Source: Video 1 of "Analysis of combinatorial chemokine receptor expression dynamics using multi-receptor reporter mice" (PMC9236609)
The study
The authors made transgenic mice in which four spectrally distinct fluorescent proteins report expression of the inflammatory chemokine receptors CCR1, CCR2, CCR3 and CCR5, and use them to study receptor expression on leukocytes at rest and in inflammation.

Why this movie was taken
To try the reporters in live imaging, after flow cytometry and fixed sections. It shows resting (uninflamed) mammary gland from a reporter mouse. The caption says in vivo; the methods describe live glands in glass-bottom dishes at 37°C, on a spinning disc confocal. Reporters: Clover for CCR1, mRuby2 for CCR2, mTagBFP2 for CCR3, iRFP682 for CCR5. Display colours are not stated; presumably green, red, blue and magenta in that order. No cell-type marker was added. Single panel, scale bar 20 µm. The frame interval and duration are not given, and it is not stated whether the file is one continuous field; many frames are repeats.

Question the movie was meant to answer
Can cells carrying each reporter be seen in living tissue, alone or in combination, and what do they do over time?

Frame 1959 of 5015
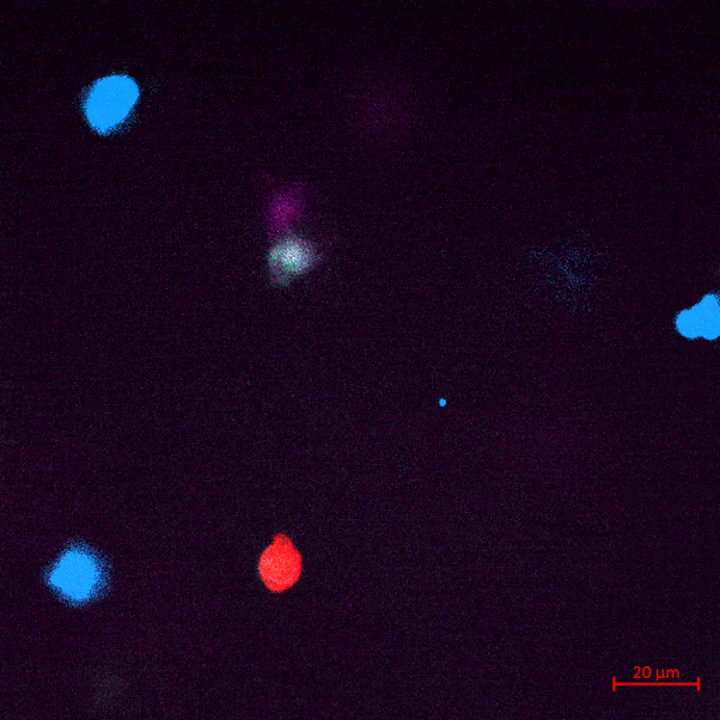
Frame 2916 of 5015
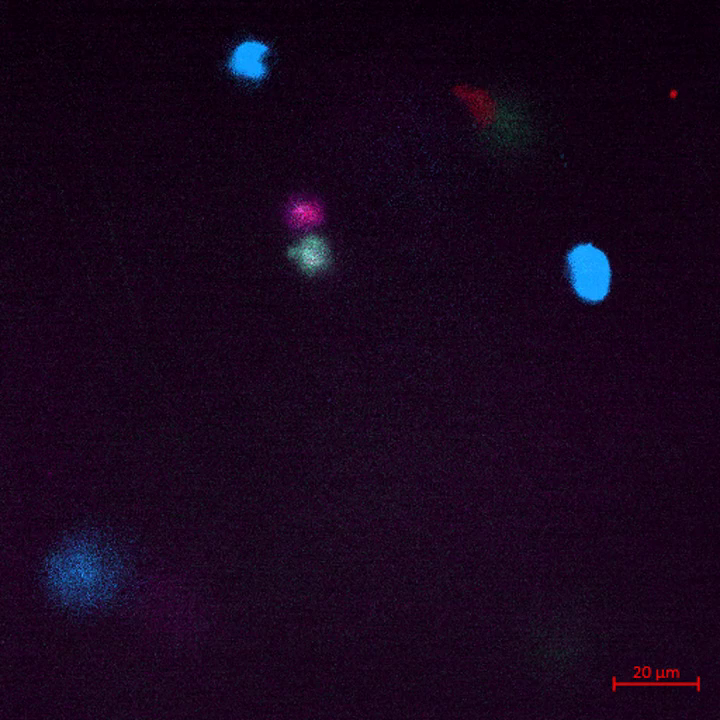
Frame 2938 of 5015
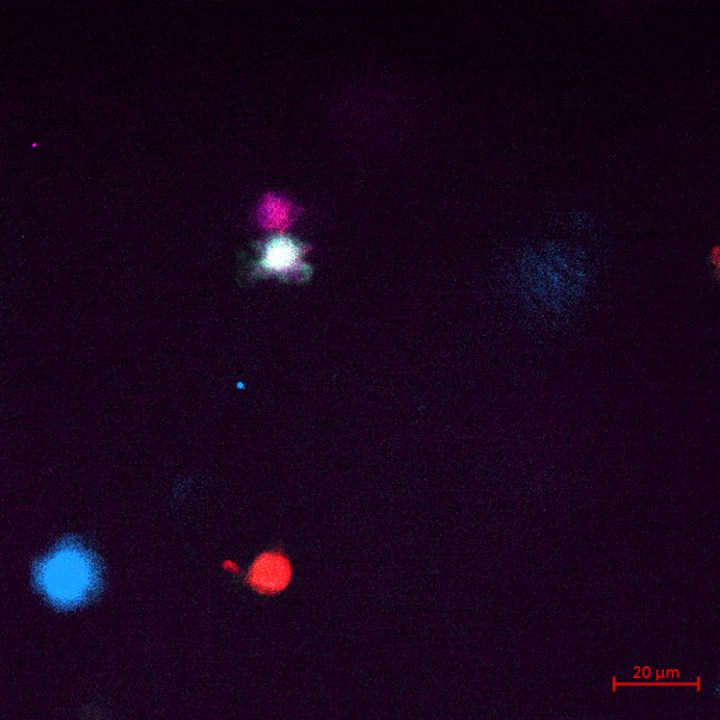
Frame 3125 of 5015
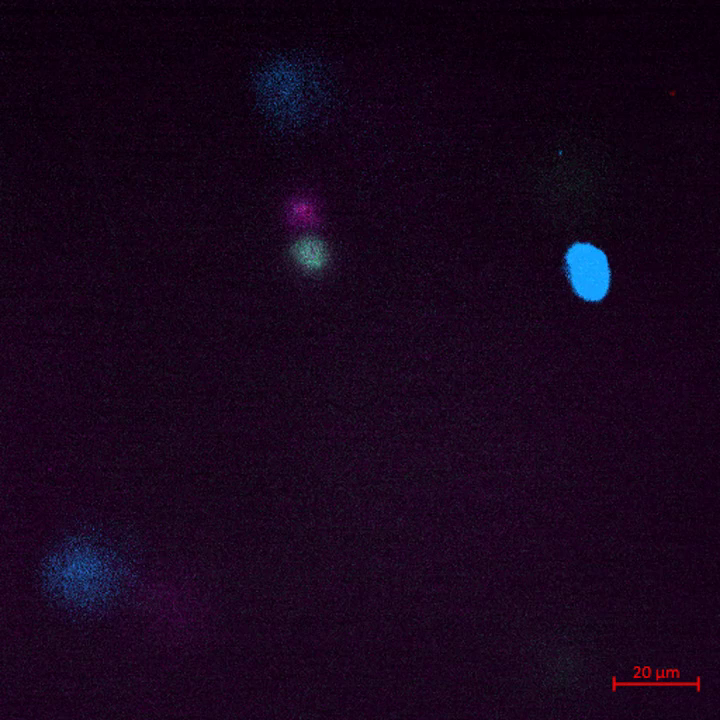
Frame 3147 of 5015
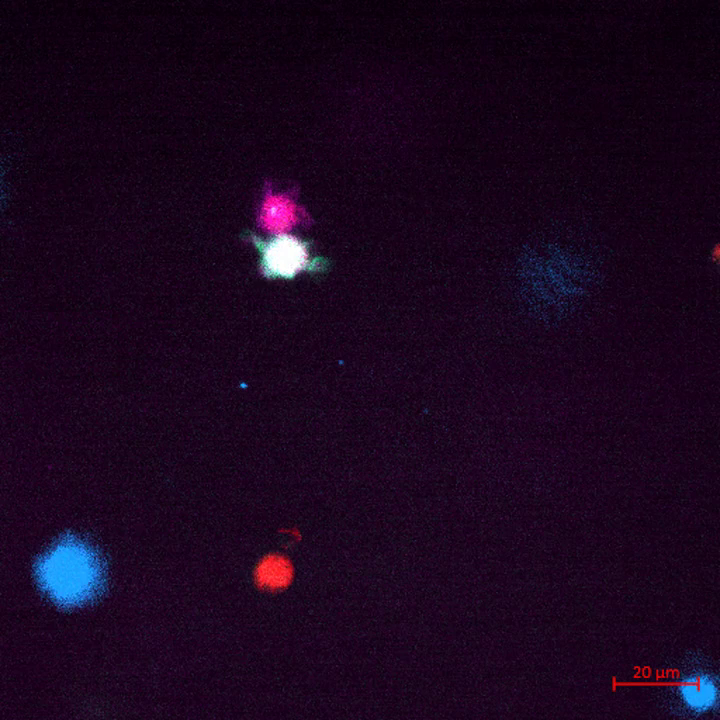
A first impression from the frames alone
A roaming CCR3 cell fits into the notch of a stable two-cell cluster, then leaves. The CCR3 cell approaches (2432), lies against both members with a gap under 1 µm for one time point (notes, about 2440 and 3070), then lies against the far side of the CCR5/CCR2 cell (2861, 3290). The pair stays joined and does not follow. The passes show one event at several depths, so this is a single encounter. A brief eosinophil-like visit to a resident phagocyte-like pair could be sampling, signalling, material transfer or a shared tissue path. Identity and function are inference.

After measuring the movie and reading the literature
Moving CCR3 cell passes through a cell-pair notch
In living mouse mammary tissue, a fast-moving cell carrying the CCR3 reporter lay in the notch between two stationary, touching reporter cells at one time point, its visible outline flattened against them, and moved on without slowing, which chance passage is enough to explain.

One travelling CCR3-reporter cell lay in the notch of one stationary pair, at one time point, and moved on. No test shows more than a passage: contact above chance came out against a directed visit, and signalling, cell identity and repetition cannot be tested here.

The file replays one recording at 24 depths, each pass lasting 210 frames with about 34 full time points. In frames 1180 to 4537 the traveller and both members of the pair share a depth (z 11.3, 11.4 and 10.5). The gap to each is about one pixel, 0.24-0.33 um, over the middle depths. That is apposition at the limit of resolution.

The outline of the traveller is unusual. Compared with 26 other complete measurements of CCR3 cells, none is as indented (solidity 0.913; minimum elsewhere 0.942) or as narrow (6.8 um; minimum 8.4). It does not overlie the CCR5 cell, by a test that detects overlap one time point later. But its visible area is also about half the usual, 55 against 103 um2, so part of it is probably lost beside the saturated multi-reporter cell. Conforming to the CCR5 cell is supported; the amount of narrowing, and the fit on the other side, are not established.

The reported second contact is mostly a depth effect. In frames 2861 and 3290 the traveller's focus is about five planes away, though a tail could be touching.

The traveller does not pause: steps of 15.7 and 19.2 um against a median of 17.8. The pair stays joined, and the CCR5 cell's green signal is back to baseline at the next clear time point. Only 1 of 28 positions is beside the pair at matching depth; 0.41 is expected for random placement, and 23% of placements give at least one. A flat test gives 2 against 0.84. With one event these tests are weak.

I infer incidental passage past an obstacle at about 0.75. Linking the blue cell between time points is also inference, since steps exceed a cell diameter. An eosinophil identity is likely, because the paper finds tissue eosinophils positive only for CCR3; the pair's identity is a guess.

The passages read cite the movie only as a demonstration of leukocyte movement, and the figures opened show other tissues. The nearest paper, with the same mice, counts CCR2 and CCR3 cells in proximity in static bone marrow images. What is left as new is one live pass in mammary gland, of low interest unless repeated.

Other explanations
1) Functional visit (sampling or signalling), about 0.12. For: apposed to both members. Against: 1 event, no slowing, not above chance, no lasting change; no activity reporter, so not excluded.
2) Optical overlap giving a false fit, about 0.1 for T23. For: saturated white side and halved visible area. Against: matched depth, and no overlay on the CCR5 cell. For frames 2861 and 3290 (T24) this is the preferred reading.
3) Reporter or material transfer, about 0.03. Against: core green of the CCR5 cell back to 48 at T25. The white cell cannot be tested; a late rise in green (57 to 77, T28-T31) begins after a delay and its cause is untested.
4) Different blue cells at T22, T23 and T24: possible, since steps (16-20 um) exceed a cell diameter. Against: one candidate there at each time point and uniform steps. The T23 apposition stands, but "approaches, then leaves" would not.
5) Channel lag: the green-only last time point suggests colours are acquired at different times, but the pair is stationary, so lag is unlikely to create the notch shape.

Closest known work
PMC13503710 (opened, passages; nearest, same reporter mice): CCR2+ and CCR3+ cells in close proximity in bone marrow, counted as interactions and reduced after CCL11; 97% of CCR3-reporter cells there are SiglecF+ eosinophils; the effect on monocytes was not contact dependent. Same: CCR3 cell beside another reporter cell. Left as new: a live pass in mammary gland, with apposition to two stationary cells and an indented outline, n=1.
PMC6513871 (opened, passages): eosinophils patrolling and crawling in healthy organs by intravital microscopy. Same: motile resident eosinophils. Differs: no mammary gland in the passages read; macrophage interactions named as future work.
PMC10357480 (opened, passages): mammary eosinophils by flow cytometry, one subset reduced in CCR3-/- glands. No live contact in the passages read.
PMC10687111 (opened, passages): intravital contacts of ILC2s with dermal macrophages, under 1 um. Different cell.
PMC7328164 (abstract only): chemokine receptors and macrophage movement in the mammary gland.

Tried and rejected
Periods 209 and 209.5: blue tracks smear; 210 collapses them. Pair depth, gap and overlap values in checks used wrong pair coordinates and were redone; the roamer profiles of a check are kept. The loose mask at T23 (solidity 0.55-0.83) took in the white cell's rim; the strict mask avoids this but loses area. My first report said that the narrowing occurred only at T23 before other time points had been measured, and called the cell rounder below the pair without noting its small area there; a check supplies the control and the caveat. The white-cell area of 62 at T24 comes from a deeper plane. Step median pools blue cells that may differ (one 137 um jump excluded). The 28 positions include a second blue cell and one edge-cut cell and are not independent; the chance tests are approximate.

